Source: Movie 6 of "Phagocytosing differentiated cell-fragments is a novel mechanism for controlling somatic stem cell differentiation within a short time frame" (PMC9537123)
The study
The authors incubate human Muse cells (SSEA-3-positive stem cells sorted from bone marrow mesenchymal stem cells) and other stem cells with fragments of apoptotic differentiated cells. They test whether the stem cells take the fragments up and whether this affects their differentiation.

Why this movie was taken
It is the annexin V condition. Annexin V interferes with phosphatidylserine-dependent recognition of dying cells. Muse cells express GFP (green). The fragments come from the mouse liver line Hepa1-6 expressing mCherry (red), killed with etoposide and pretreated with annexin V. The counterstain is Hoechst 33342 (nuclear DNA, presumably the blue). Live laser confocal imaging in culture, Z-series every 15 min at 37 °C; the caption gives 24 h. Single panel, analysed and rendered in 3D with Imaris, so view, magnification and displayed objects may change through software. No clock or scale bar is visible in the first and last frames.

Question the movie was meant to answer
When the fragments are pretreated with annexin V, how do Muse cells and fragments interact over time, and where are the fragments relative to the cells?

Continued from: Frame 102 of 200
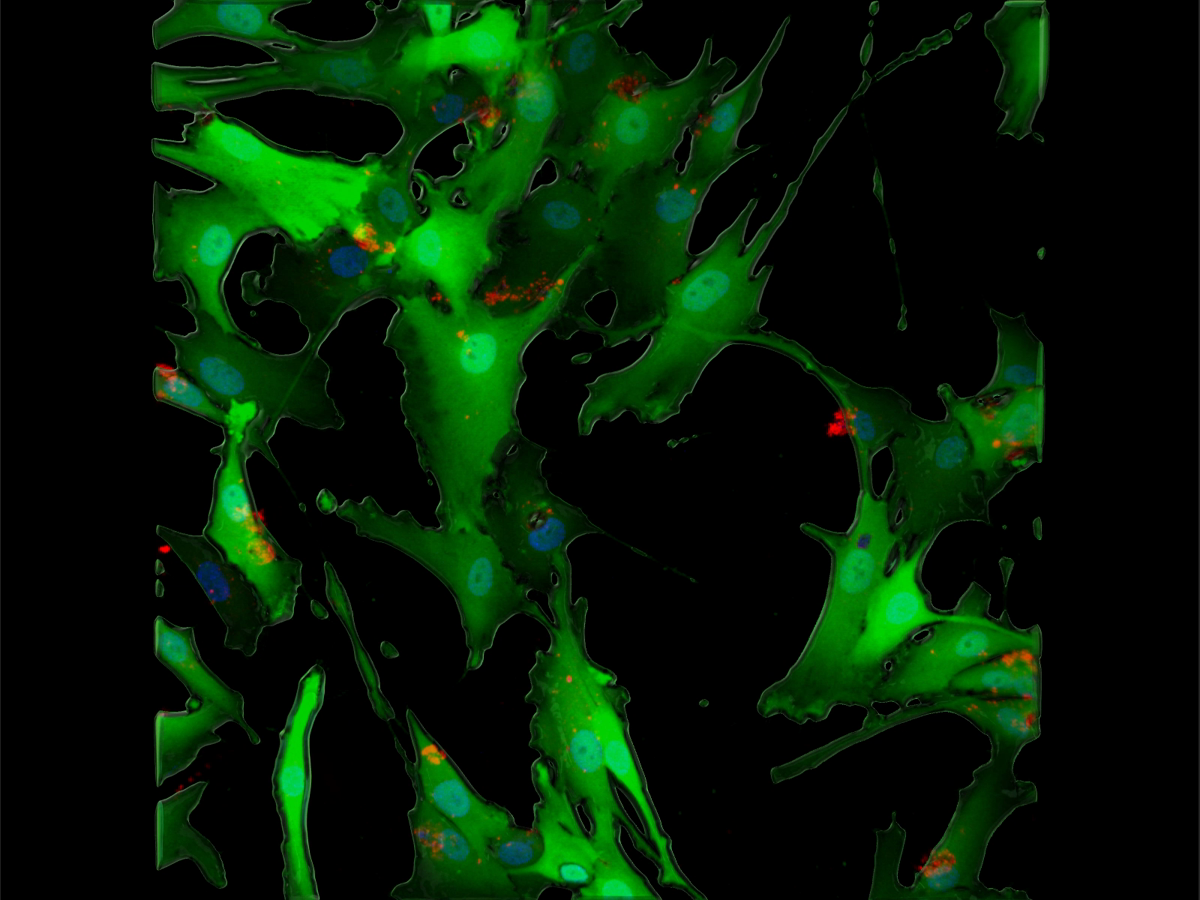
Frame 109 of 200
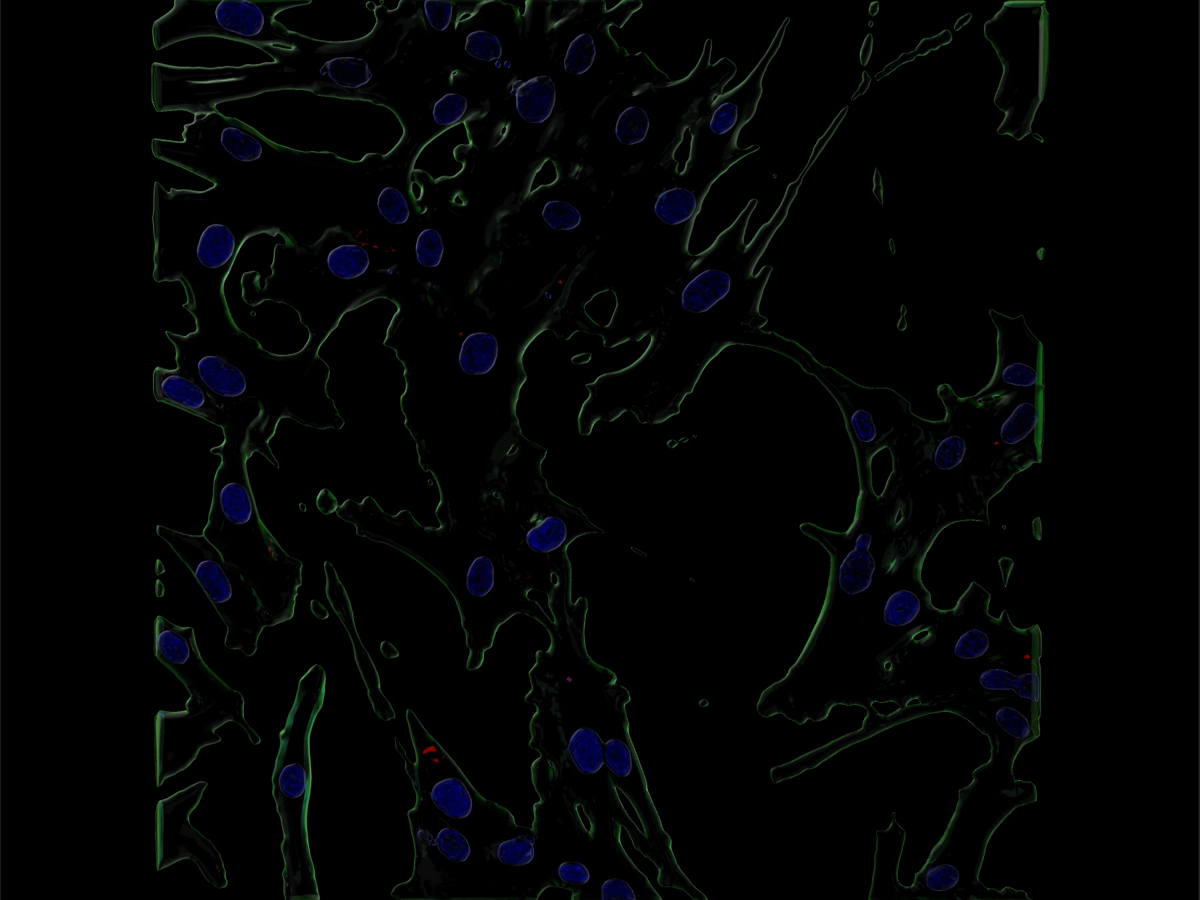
The Muse cells have not visibly moved or changed over this interval: their nuclei, cell margins and fragment clusters hold the same positions, so the movie appears to pause at one time point while the display changes. The cells have not lost their cytoplasm, and the mCherry cargo has not been digested. Hoechst fades and returns, and the rendering then suppresses most GFP and mCherry, leaving cell outlines and nuclei, perhaps by clipping the volume or changing opacity.

The exposed nuclei still offer a clue. Beside the dark pocket in the dim central cell, the nucleus is notched where the pocket adjoins it, as expected if a bulky vacuole or tightly pressed fragment deforms it. In the right-hand group, a small Hoechst-stained body touches one nucleus exactly where the mCherry-edged, GFP-excluding pocket lay. It is therefore probably apoptotic DNA held in that pocket and not a bud of the Muse cell's own nucleus, which would be expected to share the nucleus's GFP. The few mCherry specks remaining near nuclei may lie at nuclear height, but this view alone cannot establish internalisation. In the study's companion movie without annexin V, the same change of rendering leaves large mCherry masses around many nuclei, which suggests less retained cargo here, although display settings may differ.

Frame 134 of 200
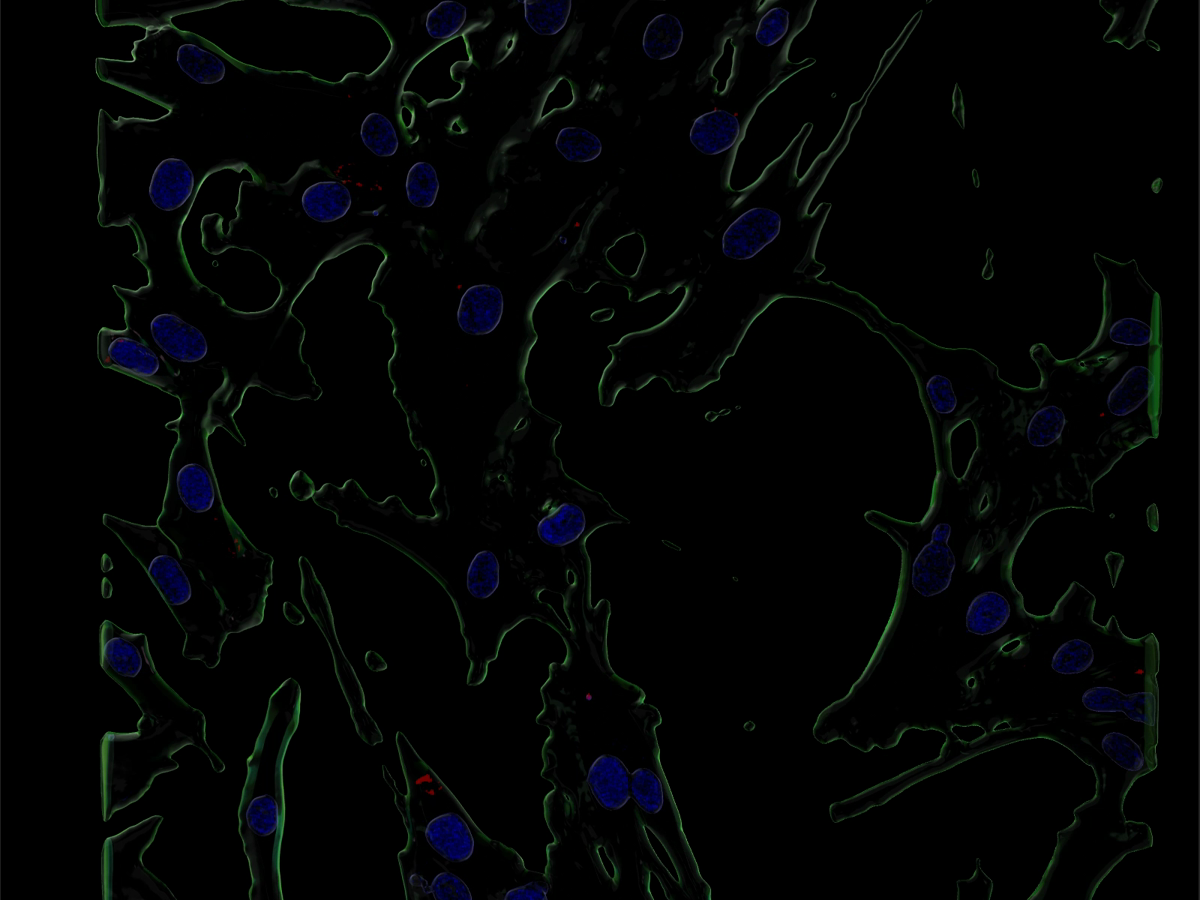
The Muse cells and their cargo remain at the same moment: nuclei, scalloped margins and mCherry specks keep the same arrangement while the view draws back and then closes in. The brighter specks in the enlarged view are therefore not new uptake, and nothing here informs on digestion or the effect of annexin V over time.

The enlarged view does sharpen two relationships. The indented nucleus in the central cell curves around the neighbouring pocket, whose rim still carries GFP-marked cytoplasm. This fits a vacuole or a deeply pressed fragment bending the nuclear envelope. In the right-hand group, the small Hoechst-stained body looks joined to its nucleus. It shows no obvious mCherry now, but most mCherry is suppressed, and the pocket at this very place carried mCherry and excluded GFP when both were fully shown. A closely apposed apoptotic body therefore remains likelier than a nuclear bud.

The surviving mCherry specks lie within the cell outlines, several close to nuclei, but no cross-section yet shows cytoplasm above and below them, so engulfment remains unproven.

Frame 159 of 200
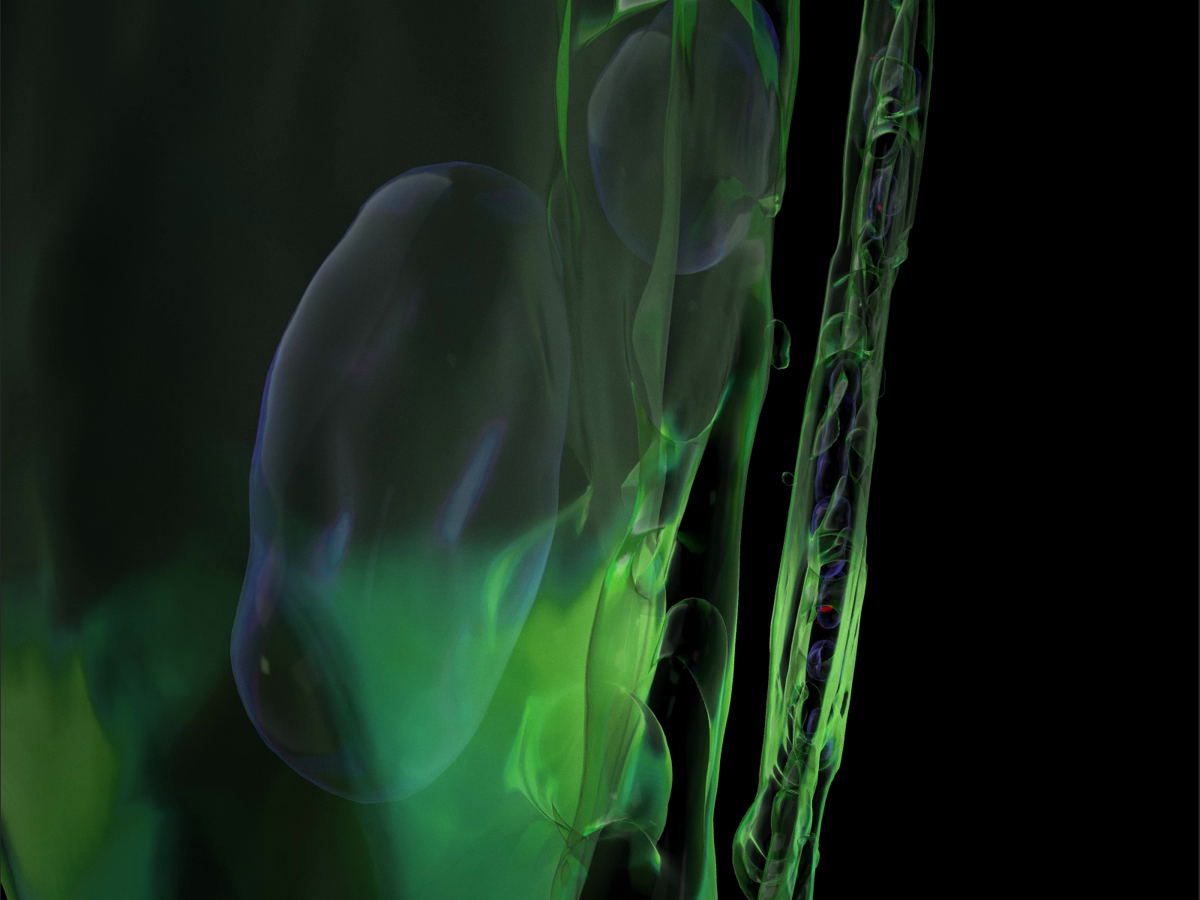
The Muse cells remain at the same moment, as far as their shapes show: the view closes in on the nucleus beside the notched one, then tilts until the cell layer is seen nearly edge-on. The apparently hollow nucleus and brighter GFP come from the rendering, not from lost chromatin or new expression. The cell chosen for the close-up carried no obvious mCherry near its nucleus when the full signal was last shown, so finding none there says nothing new about uptake.

The side view adds the missing depth. The Muse cells form a thin sheet, as spread stromal cells do, with their nuclei lodged between an upper and a lower GFP-marked boundary and filling much of the thickness. In the distant, edge-on part of the sheet, about three small mCherry specks lie between those boundaries at about nuclear height rather than on top. That favours uptake of at least some fragments despite annexin V, probably into phagosomes held near the nucleus. However, many cells are stacked along this line of sight, so a fragment wedged between cells or in a surface fold could look the same. The large clumps are not visible here, so their position remains untested.

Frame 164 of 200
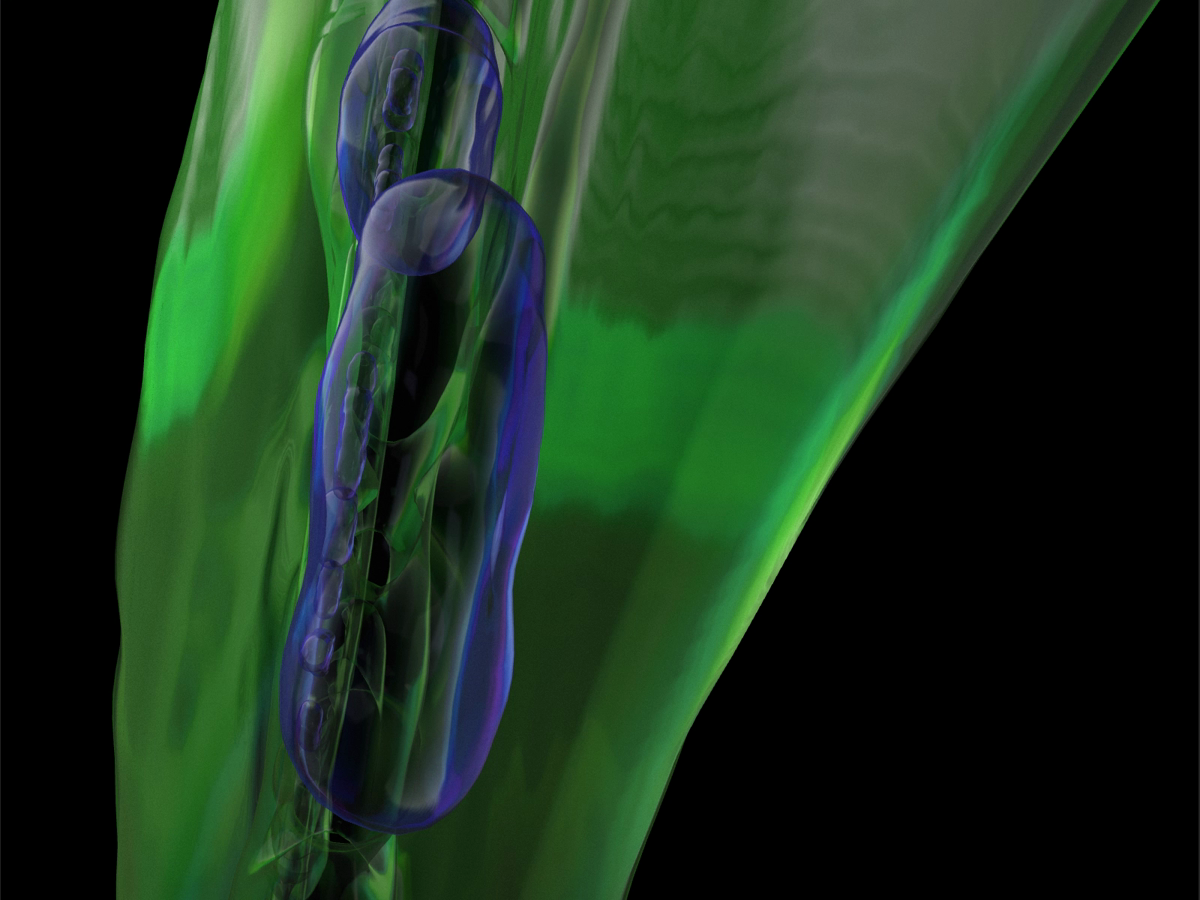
The Muse cells still appear held at the same moment. The nuclei keep their order while the view swings through the plane of the cell layer, so nothing here reports migration, digestion or a timed effect of annexin V.

Seen edge-on, the foreground nucleus is narrower than before but still long, as expected of a nucleus flattened by the tension of a spread stromal cell, though axial blur makes its true thickness uncertain. More distant nuclei line up in a single thin row between the GFP-marked upper and lower boundaries, so these cells lie mostly side by side rather than piled up.

One mCherry speck stays at the edge of a distant nucleus as the tilt begins, still between those boundaries. This modestly supports a perinuclear, perhaps phagosomal position, but so small a turn cannot exclude a surface fold or a gap between cells. The speck then drops from view, probably because it is clipped or hidden, so its disappearance is not evidence of clearance.

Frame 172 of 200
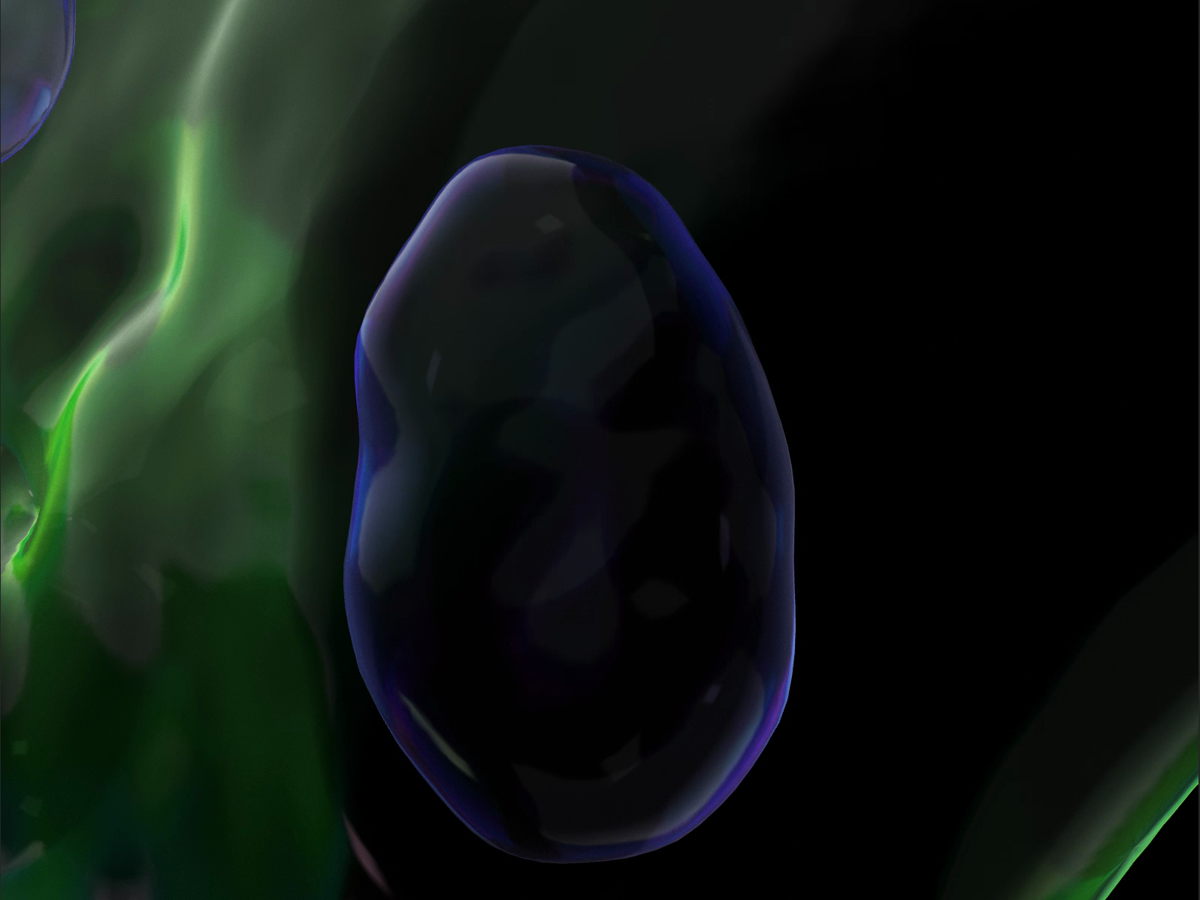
The Muse cells still show no sign of movement or digestion. The view turns from the edge of the cell layer toward its face, so this interval reports on cell architecture rather than on any response to annexin V.

The foreground nucleus opens from a narrow profile into a broad oval while its length changes little, which confirms that it is a flattened disc, as expected in a spread stromal cell whose actin cap and adhesions press on the nucleus. Its dark interior and the dim cytoplasm around it come from the transparent rendering, not from lost chromatin or GFP.

This nucleus has a shallow dent on the side facing the neighbouring cells, with no obvious mCherry body in it. Nuclear indentation therefore need not mean cargo, which weakens my use of the notched nucleus as evidence for a vacuole. The bright GFP ridge nearby is probably a fold or overlapping cell margin. Only faint mCherry traces appear below, too little to judge uptake.

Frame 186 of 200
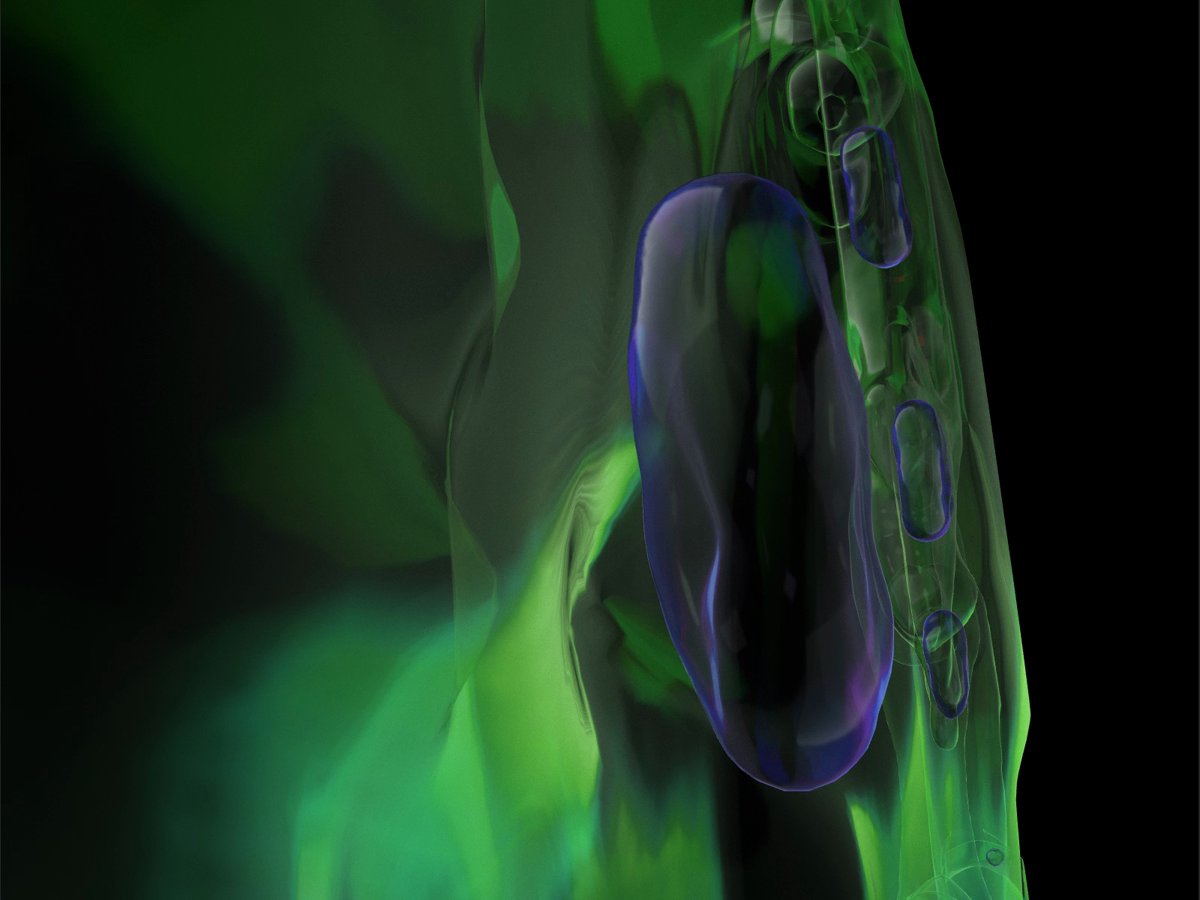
The Muse cells still appear held at the same moment. The view turns past the face of the foreground nucleus and back to the cell layer's edge, so the fading and return of GFP reflect clipping and transparency, not expression or movement.

The distant cells again form one thin layer, with three flattened nuclei in a row between GFP-marked boundaries. An mCherry speck appears briefly between two of these nuclei, within the layer at nuclear height, then fades almost from view. A second pass through the layer thus modestly supports uptake of some fragments despite annexin V, though a gap between cells could still hold this one.

Rounded, GFP-bordered outlines near the nuclei could be vacuoles, but most show no obvious mCherry and may be contours of overlapping cells. The foreground nucleus shows lengthwise creases, probably envelope folds common in spread stromal cells, which further weakens nuclear indentation as evidence of cargo.

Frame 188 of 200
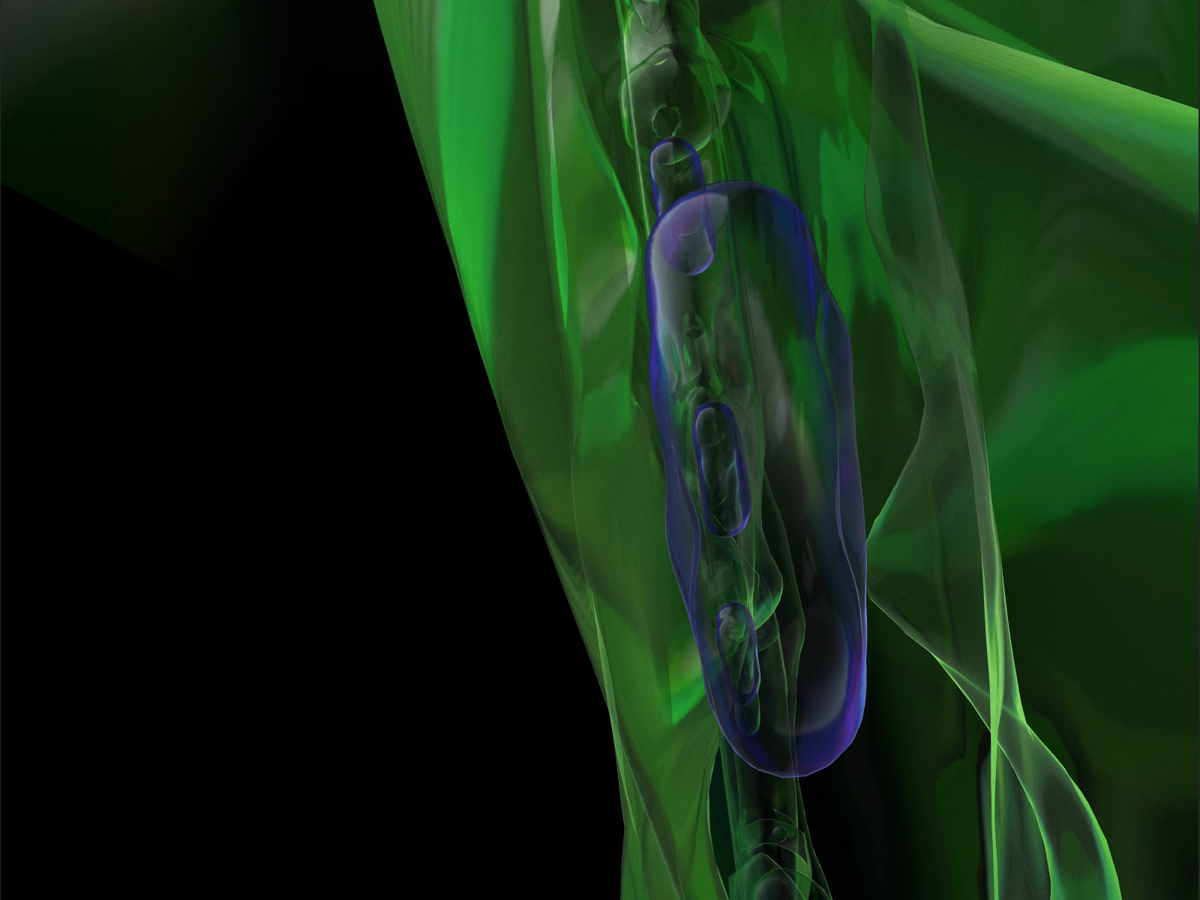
The Muse cells still appear held at the same moment, with no migration, uptake or clearance to read. The view swings around the foreground nucleus, so the distant nuclei sliding behind it are not moving through the cell layer.

This angle places the foreground nucleus between GFP-marked boundaries on both sides, with the three flattened distant nuclei lined up behind it. That is expected of spread stromal cells sharing one thin layer. The foreground nucleus keeps a gently wavy outline as it turns, so its undulations are probably real envelope folds, although some lines within it are distant cell contours seen through it.

No distinct mCherry body touches this nucleus. Only a barely visible mCherry trace remains between the upper two distant nuclei, and the rounded outline above them contains none. This view therefore adds little evidence for uptake despite annexin V.

